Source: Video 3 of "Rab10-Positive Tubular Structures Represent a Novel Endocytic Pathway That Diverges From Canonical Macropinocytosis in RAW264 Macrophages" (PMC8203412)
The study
The authors film live RAW264 cells, a mouse macrophage line, to follow the small GTPase Rab10 during macropinocytosis, the uptake of extracellular fluid into large vesicles. In most of their experiments they switch Rac1 on and off with blue light, using photoactivatable Rac1.

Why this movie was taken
It is the check under near-physiological conditions, where ruffling and macropinocytosis are stimulated with phorbol myristate acetate (PMA; 100 nM in the text, 10 nM in the figure legend) instead of Rac1 photo-manipulation. A single panel shows a cell expressing EGFP-Rab10 (green, the location of tagged Rab10) by confocal imaging, overlaid on the phase-contrast image (grey). The authors count macropinosomes as phase-bright structures larger than 2 µm in diameter. Playback is ×80 speed; the frame interval and total duration are not stated, and no clock is visible in the two frames supplied. Scale bar 10 µm.

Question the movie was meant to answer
In a PMA-stimulated macrophage, where does Rab10 appear over time, and how does its signal relate to the structures seen in phase contrast and to what becomes of them?

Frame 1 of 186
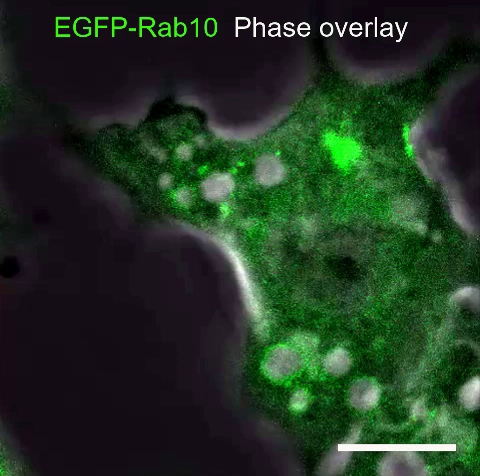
This macrophage is already drinking: phase-bright vacuoles fill its cytoplasm, several about 2.5 to 3.5 µm across and so large enough to count as macropinosomes. PMA mimics diacylglycerol and activates protein kinase C, which in macrophages drives actin-rich ruffles that fold into cups and seal around extracellular fluid. The usual fate is maturation through Rab5 and Rab7 stages toward lysosomes, although some vesicles return to the surface. Rab10 cycles between a soluble GDP-bound pool and a membrane-bound GTP form, so EGFP-Rab10 on a vacuole reports recruitment there, though not directly its activation.

Here Rab10 is selective. It rings one large vacuole below the nucleus and marks a small neighbour, while similar-sized vacuoles nearby and in the upper lobe carry little or none. The vacuoles therefore differ in membrane identity, perhaps by age or by route of formation; one frame cannot say which. Diffuse signal fills the cytoplasm, probably the soluble pool, and is weaker over the nucleus with its dark nucleolus. An intense patch above the nucleus is probably Golgi or recycling endosomes, where Rab10 is known to reside. Another lines a short stretch of the cell margin, possibly a ruffle or cup. The test is whether Rab10-positive vacuoles lose the protein, mature, or disappear.

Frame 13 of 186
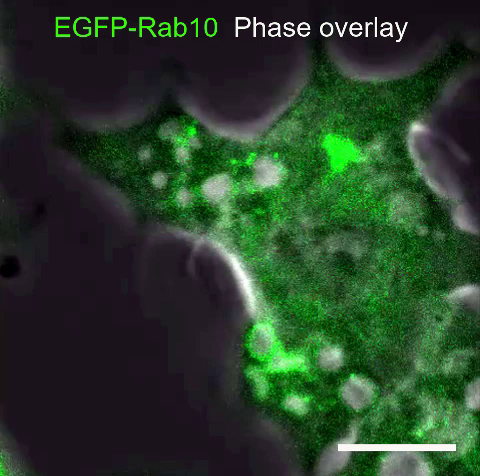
The Rab10-positive vacuole caves in without first shedding Rab10, while most of its Rab10-poor neighbours persist. Its lumen first shrinks and turns angular, then by frame 13 flattens, between one acquired image and the next, into an elongated sac. The sac is still phase-bright and still outlined by Rab10, but its visible area has fallen from about 4 to 2.6 µm². It has therefore lost volume quickly without fully emptying. Fluid may have left through a reopened connection to the surface, by osmotic export or by transfer to another compartment; fusion with an adjacent vacuole or a shift out of focus also remains possible.

Just before this, a second Rab10-ringed vacuole becomes clear at the adjoining cell edge, where only a small pale body lay before. It may be newly formed, enlarged or newly in focus, so early Rab10 arrival is possible but not shown, and no closure is resolved. The Rab10 patch at the opposite margin fades, so that association was transient, whereas the perinuclear patch persists as expected of a resident compartment.

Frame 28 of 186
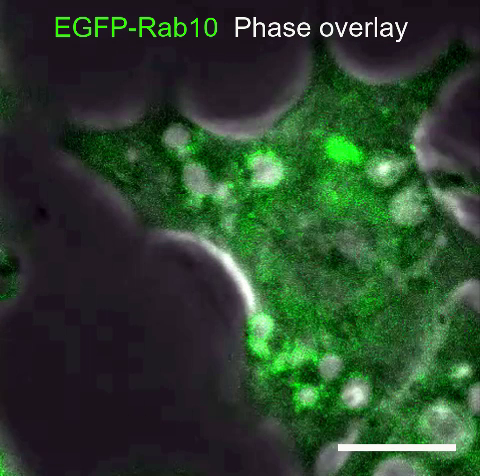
The flattened Rab10 sac now tubulates and gradually loses its visible lumen. It first sends a thin Rab10-positive tubule toward the cell interior, with some fluid still inside, and then resolves into weaker lobes and puncta as its phase-bright area dwindles to under 1 µm². Tubules raise surface relative to volume, so membrane could be carried away in small carriers, though where it goes is not visible. The Rab10-ringed vacuole at the adjoining edge now seems to follow: its lumen narrows while Rab10 stays on it and gathers into a tail. The two Rab10-poor vacuoles nearby remain round and phase-visible.

Rab10 also gathers in patches around a vacuole in the upper lobe that was already established, so early arrival is not the only route. Docked Rab10 vesicles could look the same. Beside the remodelling margin near the perinuclear patch, another phase-bright vacuole emerges without a strong Rab10 ring; it may be newly formed or have moved into focus. If new, it suggests that Rab10 marks only some macropinosomes.

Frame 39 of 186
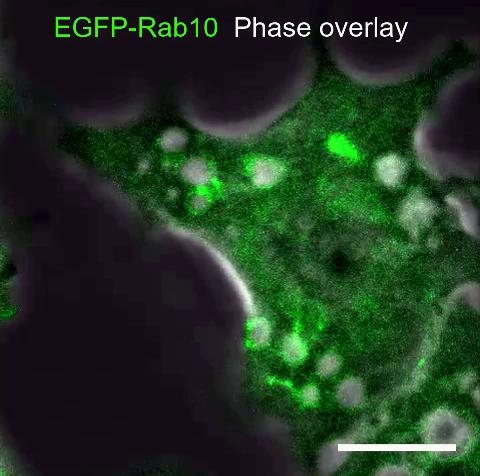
Rab10-positive membrane is now drawn out while vacuoles reappear with fluid in them. Where the flattened sac lay, an elongated Rab10-outlined body rounds into a phase-bright vacuole about 2 µm across, with a tapering Rab10 tubule toward the nucleus that later looks forked. My earlier reading of a break-up was therefore too final: the sac may have refilled, or a new vacuole may have formed or fused there. As it rounds, it leaves a dense Rab10 patch at its outer end, and this patch stretches into a strand about 3 µm long that reaches the small Rab10-ringed vacuole nearby. Such narrow extensions are probably pulled by motors along microtubules, and could move membrane between compartments without releasing much fluid.

The edge vacuole did not collapse as I suggested; it loses its tail but keeps its lumen and Rab10. In the upper lobe, Rab10 concentrates between a large vacuole and a smaller one just below, which it rings. The Rab10-poor vacuoles by the lower cluster stay round and show no Rab10 tubules, so tubulation here tracks with Rab10, though this cannot show that Rab10 causes it. The perinuclear patch shrinks from about 7 to 5 µm².

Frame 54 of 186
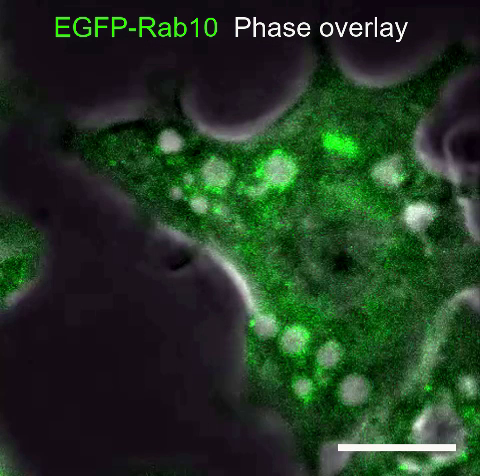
Rab10 now leaves some vacuoles while their fluid stays in. The edge vacuole loses its nearly complete Rab10 ring, first to patches and then to a punctum at its margin, yet its lumen remains round and similar in size. Rab10 loss therefore need not accompany collapse. Extraction by GDI after GTP hydrolysis could explain this, as could export in tubules. Nearby, the strand that had touched the small vacuole parts from it early, gathers into a bright body beside the refilled vacuole and then disappears; this suggests that a membrane link broke, but not where the membrane went. The small vacuole keeps its Rab10 ring. The refilled vacuole loses its long tubule too but keeps a ring, so losing a tubule does not necessarily clear the membrane.

In the upper lobe, Rab10 fades between the paired vacuoles, and the smaller one loses its ring while keeping a lumen. The vacuole nearest the perinuclear patch instead swells toward 3 µm and gains a fuller Rab10 ring after briefly looking two-lobed, possibly through fusion. Rab10 is thus cycling on individual vacuoles independently, rather than changing cell-wide.

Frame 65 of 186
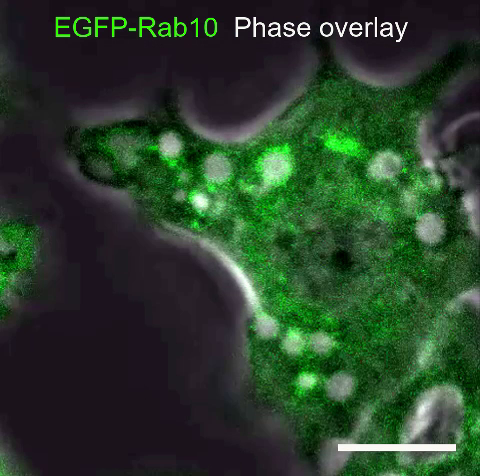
Rab10 is being reassigned between vacuoles again, and gaining it does not predict a single outcome. In the lower cluster, Rab10-positive lobes spread from the small vacuole toward its Rab10-poor neighbour, then gather back around one compact body. Membrane from a short tubule or docked vesicles has probably merged back, so such extensions need not all end in scission. The refilled vacuole keeps its ring for most of the interval, then its Rab10 becomes patchier, while the old edge vacuole stays round without regaining a ring.

In the upper lobe, the smaller vacuole becomes intensely phase-bright, but Rab10 only gathers in modest patches at its edge and does not form a strong ring. Its lumen contents or depth have probably changed more than its Rab10. Its larger partner has little beyond patches below it.

The cell is also remodelling its margins, probably by continued PMA-driven ruffling. The lobe tip rounds out around two pale compartments that may be new cups or macropinosomes; they carry little Rab10, and their closure is unresolved. At the opposite margin, irregular phase-bright vacuoles become round without strong Rab10 rings, and small vesicles appear nearby. Rounding and persistence evidently do not require prominent Rab10.

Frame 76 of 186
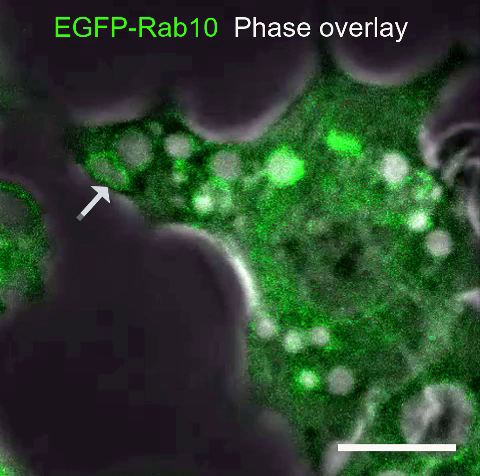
Rab10 arrives late in the interval on one of the pale compartments at the lobe tip. This compartment, about 4 µm long and 2 µm wide, carried almost no Rab10 at frame 69. It shows a faint outline by frame 73 and a nearly continuous one by frame 76, when the authors place an arrow on it. Its equally pale neighbour is not simply blank: it has a weak, broken Rab10 outline first, at frames 69–73, shared along the side facing the arrowed compartment, and keeps only a trace by frame 76. Rab10 may therefore touch both membranes but be retained on one. The low phase brightness and irregular shape suggest a cup still open to the medium or a vacuole only just sealed. If it is open, Rab10 can load before closure, probably through local activation by a GEF or delivery in vesicles.

At the opposite margin, a small vacuole beside the large Rab10-poor ones becomes very phase-bright, swells, then turns compact, with only a weak, dotted Rab10 rim. Patches mark the small vesicles next to it.

The vacuole near the perinuclear patch extends a short Rab10 tubule, which gives way to a broad cap on the same vacuole. The membrane has probably merged back rather than been cut free. The lower cluster changes little.

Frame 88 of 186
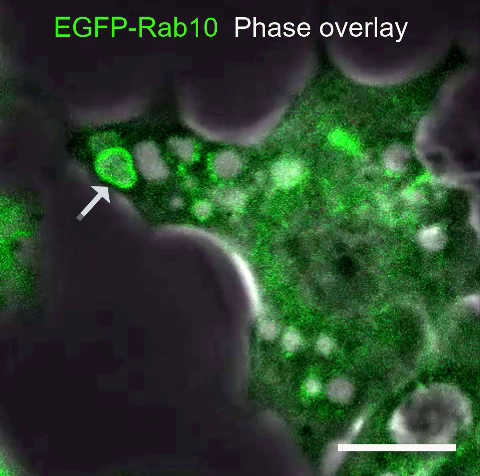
Rab10 keeps accumulating on the arrowed compartment at the lobe tip: its outline becomes continuous and roughly doubles in brightness by frame 84. The compartment widens from a narrow sac into a broader, still tapered vacuole about 3.4 µm across. This fits continued recruitment as a nascent macropinosome fills out, perhaps with GEF activity reinforcing membrane binding, though neither sealing nor GEF activity is shown. Its neighbour loses the weak outline it had, becomes oblong and shifts inward without a ring, so two adjacent compartments are now on different Rab10 programmes.

Elsewhere Rab10 declines while fluid stays in. The vacuole nearest the perinuclear patch loses its cap and ring early but keeps its lumen, as the old edge vacuole did.

At the opposite margin, the compact phase-bright vacuole with the weak Rab10 rim abruptly disappears as a separate body, leaving a looser cluster of pale vesicles and Rab10 patches; fusion, fragmentation or loss of focus could explain this. By the end, a short Rab10 strand lies by the remodelling edge. The large Rab10-poor vacuole above it dims late, so even unmarked vacuoles may be emptying or leaving focus.

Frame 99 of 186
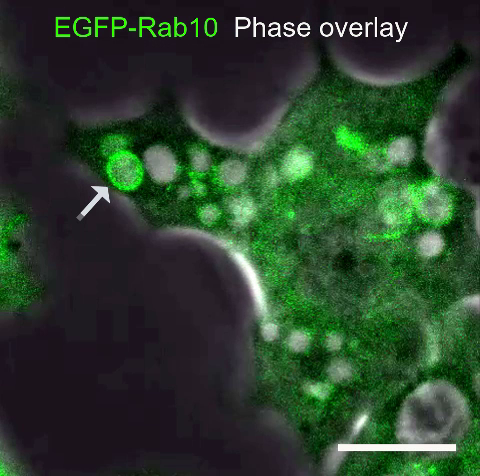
The arrowed compartment now relaxes from a tapered sac into a nearly circular vacuole, just over 3 µm across, and keeps its full Rab10 ring. This rounding suggests that actin constraint is easing as a macropinosome matures, although sealing remains unproven. Its neighbour also rounds up, to about 3 µm, without a ring, so rounding does not need prominent Rab10.

At the opposite margin, the loose cluster gathers into a rosette of Rab10-coated vesicles, then resolves into two large vacuoles. The outer one, about 3 µm across, has a nearly continuous ring. Vesicle fusion probably built them, though fresh uptake or movement into focus is possible. A Rab10 strand first projects from the rosette toward the nucleus, then lies below the vacuoles, consistent with a tubule that may have been cut free.

In the lower cluster, the small Rab10-marked vacuole abruptly changes from a compact, bright body into a dimmer, two-lobed one as the Rab10 around it thins, while its Rab10-poor neighbour keeps its lumen. The unmarked vacuole that had dimmed is clearly phase-visible again, so my suggestion that it was emptying is unlikely.

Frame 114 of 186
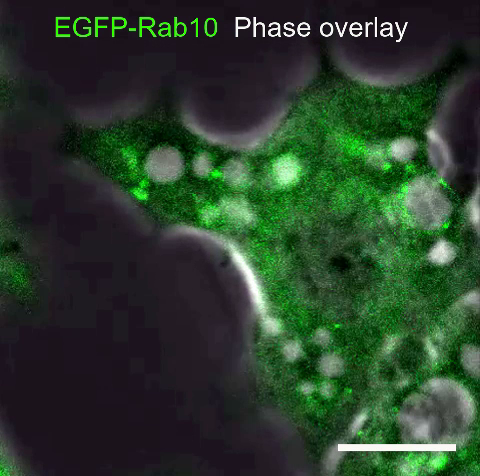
The arrowed macropinosome abruptly empties while Rab10 is still on it, ending in tubules. Between two successive images, at frame 103, its outline of just over 3 µm contracts to about 2.6 µm, its lumen nearly disappears, and Rab10 fills the whole body, as expected of crumpled membrane. In the next image, frame 106, the body has become branched Rab10 tubules, and only patches remain by frame 114. A smaller Rab10-ringed compartment beside it, joined to it by a narrow Rab10 bridge at frame 103, becomes teardrop-shaped with a tubule, then collapses too. The Rab10-poor neighbour keeps its size, which argues against a local focus shift. The speed of emptying suggests the fluid escaped through a connection to the surface rather than by slow osmotic export, with tubules then dispersing the membrane, but no opening is resolved.

At the opposite margin, the outer Rab10-positive vacuole grows to about 4 µm as its inner partner's outline is lost, probably through fusion. Its Rab10 then becomes patchy while its fluid stays, so marked vacuoles still have more than one fate. The nearby strand breaks into puncta and disappears, supporting scission. In the lower cluster, the two-lobed body becomes two separate small lumens, by fission or as a second vesicle comes into view. The perinuclear patch shrinks from about 4 to 3 µm², so it is less stable than I suggested, unless it is leaving focus.

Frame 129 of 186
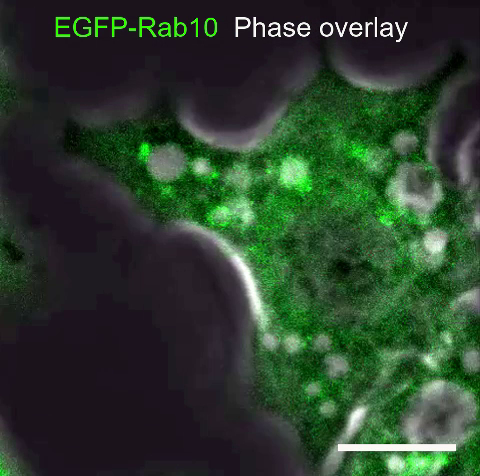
Rab10 is leaving the large vacuole at the margin nearest the nucleus while the vacuole stays about 4 µm across. Its patches first gather on the nucleus-facing side, break into puncta, and by the end form mainly a cluster beside it. This looks more like export in tubules or small carriers than uniform release by GDI, although scission is not resolved. The lumen turns darker in the middle with a bright rim, so its depth or contents may have changed, but a phase halo or focus shift could look similar and it has not clearly emptied.

In the upper lobe, the collapsed macropinosome does not refill. Its Rab10 remnants pass around the Rab10-poor neighbour, briefly as a strand, and dwindle to a compact body at its edge. That neighbour stays near 3 µm without a ring, so contact alone does not transfer Rab10 to it. Near the lobe's base, a Rab10 patch resolves into a ringed vesicle just under 2 µm. The larger phase-bright vacuole there, which had shed its Rab10, regains a ring by frame 121 that then gathers into a cap, so recruitment to one vacuole is reversible and repeatable. In the lower cluster, the small lumens persist while the Rab10 around them thins to faint rims and a punctum.

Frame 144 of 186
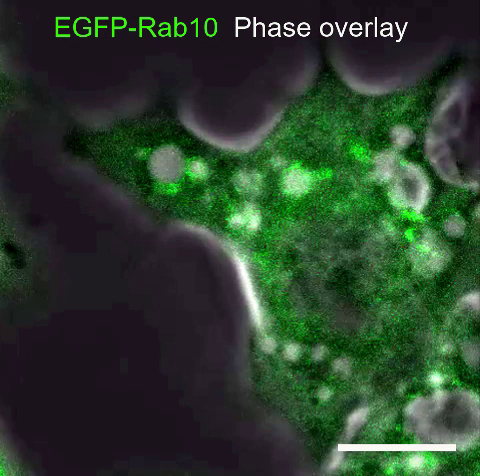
Rab10 that left the large vacuole near the nucleus stays beside it as a dynamic compartment. Its puncta spread by frame 133, gather by frame 140 into a compact, hollow-looking body, then stretch into a short chain whose lower end reaches the paler vacuole below. The chain could be tubules or docked vesicles passing membrane between compartments, but no continuous connection is resolved. This tempers my export reading: the material remained local rather than dispersing.

The large vacuole narrows from about 4 to 3 µm across and briefly points toward that body, suggesting traction or loss of membrane and fluid, while a smaller pale vacuole swells against its other side. It shrinks without regaining a ring, so volume loss need not coincide with strong Rab10. The unmarked vacuole below it, bright until frame 133, also dwindles to a small dim body as the paler vacuole beside it enlarges to about 3 µm; fluid transfer or a focus change could explain this, so lacking Rab10 does not guarantee stability.

Near the lobe's base, the vacuole with the Rab10 cap gains a fuller coat, then extends a short Rab10 tubule while its lumen persists. The small ringed vesicle instead loses its Rab10 ring between frames 136 and 140, while a phase-bright lumen remains against its neighbour. The unmarked lobe-tip vacuole remains round, with Rab10 remnants beneath it.

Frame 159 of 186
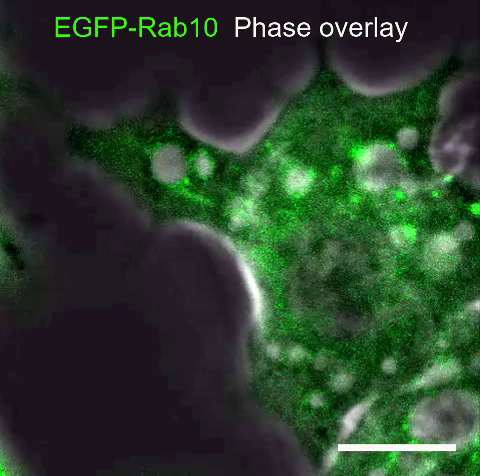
Two neighbouring vacuoles near the nucleus appear to fuse with no more than sparse Rab10 at their edges. The large, nearly Rab10-free vacuole and its smaller partner become one bent, two-lobed body by frame 148. The lobe nearer the lobe base then expands as the other fades, leaving a single vacuole about 4 µm across. Fluid and membrane have probably pooled in one lobe, so fusion here needs no full Rab10 ring, although Rab10 at the contact could be too sparse to see. The expanding vacuole comes up against the shrunken perinuclear Rab10 patch. The patch now looks like a cap on it but was there before, so contact need not mean recruitment.

The Rab10 chain below disperses into puncta, some toward the cell edge, so export is again plausible after my doubt at frame 144. Late on, a vacuole about 2 µm across with a Rab10 cap appears there, by fusion, refilling or entry into focus.

Near the lobe's base, the tubule separates from its vacuole and fades, suggesting scission; the lumen persists. A small vacuole beside the unmarked lobe-tip one gains a Rab10 ring by frames 148–155 and keeps its lumen. Rab10 remnants beneath the lobe-tip vacuole stretch into a thin strand toward the cell body.

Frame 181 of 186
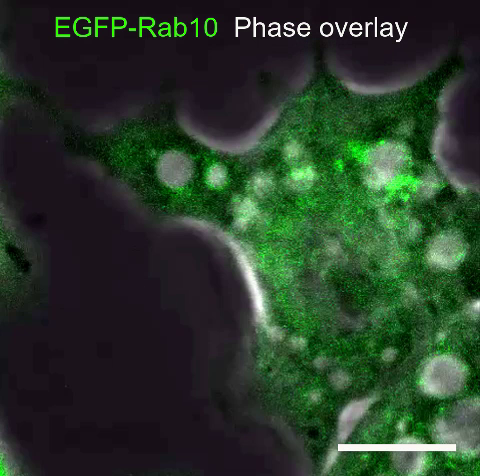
Rab10-positive carriers regather around the merged vacuole near the nucleus. Scattered puncta line its lower flank by frame 174, then form a dense, mesh-like cluster by frame 181, with a thin strand toward the cell edge. This could be a tubule network growing from the vacuole or clustered vesicles docking on it; their direction of exchange is unresolved. The perinuclear patch still abuts the opposite side, and the fluid stays in. The dispersal I described at frame 159 was therefore followed by local regathering, whether of the same membrane or of new carriers.

The small capped vacuole below instead becomes irregular, then loses both its Rab10 and its clear lumen. The paler vacuole beside it rounds up without a ring. Near the lobe's base, the vacuole that had shed its tubule regains a Rab10 rim at frames 163–166, sheds most of it by frame 174, and only then shrinks, its visible area halving by frame 181. Here volume is lost after Rab10 declines, not while it is strong. The unmarked lobe-tip vacuole remains round, but a smaller unmarked one above the merged vacuole fades, through fusion, emptying or focus loss.

Beyond the lower boundary, probably in a neighbouring cell, an elongated phase-bright compartment rounds to nearly 4 µm with partial Rab10 at its rim, resembling a maturing macropinosome.

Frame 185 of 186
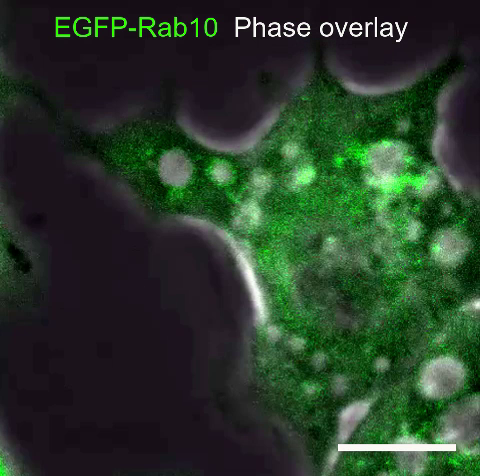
Rab10 membrane beside the merged vacuole now condenses into a bridge. In a single step between images, the mesh-like cluster becomes a thicker band reaching from the vacuole's lower flank to a small, pale vacuole next to it. This could be a tubule linking the two or a row of docked vesicles, and neither continuity nor transfer is shown. The merged vacuole keeps its fluid.

Near the lobe's base, the shrunken vacuole stays small and rounds off, with only a Rab10 patch on it; it neither refills nor tubulates, so whether it is emptying is unresolved. The small vacuole between it and the lobe tip has a nearly complete Rab10 rim with a short tail, while the unmarked lobe-tip vacuole still has only Rab10 remnants beneath it. In the neighbouring cell, the large round vacuole loses most of its partial rim without losing its lumen.

The movie thus ends with Rab10 still cycling on individual vacuoles: tubulation and abrupt emptying occurred on Rab10-rich ones, but others shed Rab10 and kept their fluid.

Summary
PMA activates protein kinase C, and PMA-induced macropinosome formation in macrophages is blocked when PKC is inhibited (PMC4310286). This macrophage already holds macropinosomes at frame 1, and Rab10 marks only some of them. Rab10 is also concentrated in a perinuclear patch, probably Golgi or recycling endosomes, which shrinks from about 9 to 5 µm² by frame 39 and to about 2 µm² by frame 121. The clearest sequence is at the lobe tip. Rab10 outlines a pale, elongated compartment faintly at frame 73 and nearly completely at frame 76, and the compartment rounds up by frame 99. It contracts and all but loses its lumen at frame 103, forms branched Rab10 tubules by frame 106 and is reduced to patches by frame 114. Its neighbour had only a weak, passing Rab10 outline (frames 69–73) and stays about 3 µm across to the end (frame 185). An early Rab10-ringed vacuole flattened at frame 13, tubulated and faded, but by frame 35 a round Rab10-positive vacuole stood in its place. Other vacuoles shed Rab10 and kept their fluid, as at the lower cell edge (frame 54) and near the nucleus (frame 129), where two vacuoles then apparently fused (frames 144–159). One vacuole at the lobe's base gained, lost and regained Rab10 (frames 50, 84, 121). Rab10 thus cycles on individual vacuoles rather than cell-wide. The 186 frames hold only 50 distinct images, each shown for three or four frames; at ×80 and an assumed 30 frames per second these would be about 10 s apart, so I give frames rather than minutes.

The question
The movie answers this partly. Rab10 appears on a subset of phase-visible vacuoles, on tubules extending from them, in puncta and in the perinuclear patch. It can load onto a compartment soon after that compartment appears (frames 65–88), and also onto established vacuoles (frames 28, 121). Strong Rab10 accompanied flattening or emptying and then tubulation in the best-followed cases (frames 1–28, 99–114), while a nearly unmarked neighbour persisted (frames 88–185). Yet other Rab10-positive vacuoles lost the signal and kept their lumens (frames 54, 84, 129), and some lumens shrank with little Rab10 on them (frames 140, 181). A Rab10 ring therefore does not fix fate. This one cell cannot show whether Rab10 causes tubulation, whether cups were sealed, or whether any vacuole reached lysosomes.

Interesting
1. The arrowed macropinosome contracted between two successive images (frame 103) and was tubules in the next (frame 106). Fluid may escape through a connection to the surface. I am fairly sure of the abrupt loss, but unsure of the route; osmotic loss through ion channels is the established way macropinosomes shrink in macrophages (PMC9630563). Loading with fluorescent dextran, then adding a membrane-impermeant quencher to the medium, would test whether the lumen is open.

2. Two adjacent lobe-tip compartments traded places: the neighbour had the weak outline first (frames 69–73), then lost it while the arrowed one gained a strong ring (frames 76–88). Local GEF activity or phosphoinositides might set identity before or near closure. I am confident of the later difference, less of the early outline, and not of the cause. Imaging Rab10 with PI(3,4,5)P3 and PI3P probes, alongside Rab5, would show when they diverge.

3. Rab10 puncta shed near the nucleus stayed local, dispersed, then regathered as a mesh and a bridge-like band to a small vacuole (frames 129–185). This could be membrane exchange between vacuoles; I am only moderately sure it is one recurring compartment. Photoactivatable Rab10, faster volumetric imaging and nocodazole would test continuity, transfer and microtubule dependence.

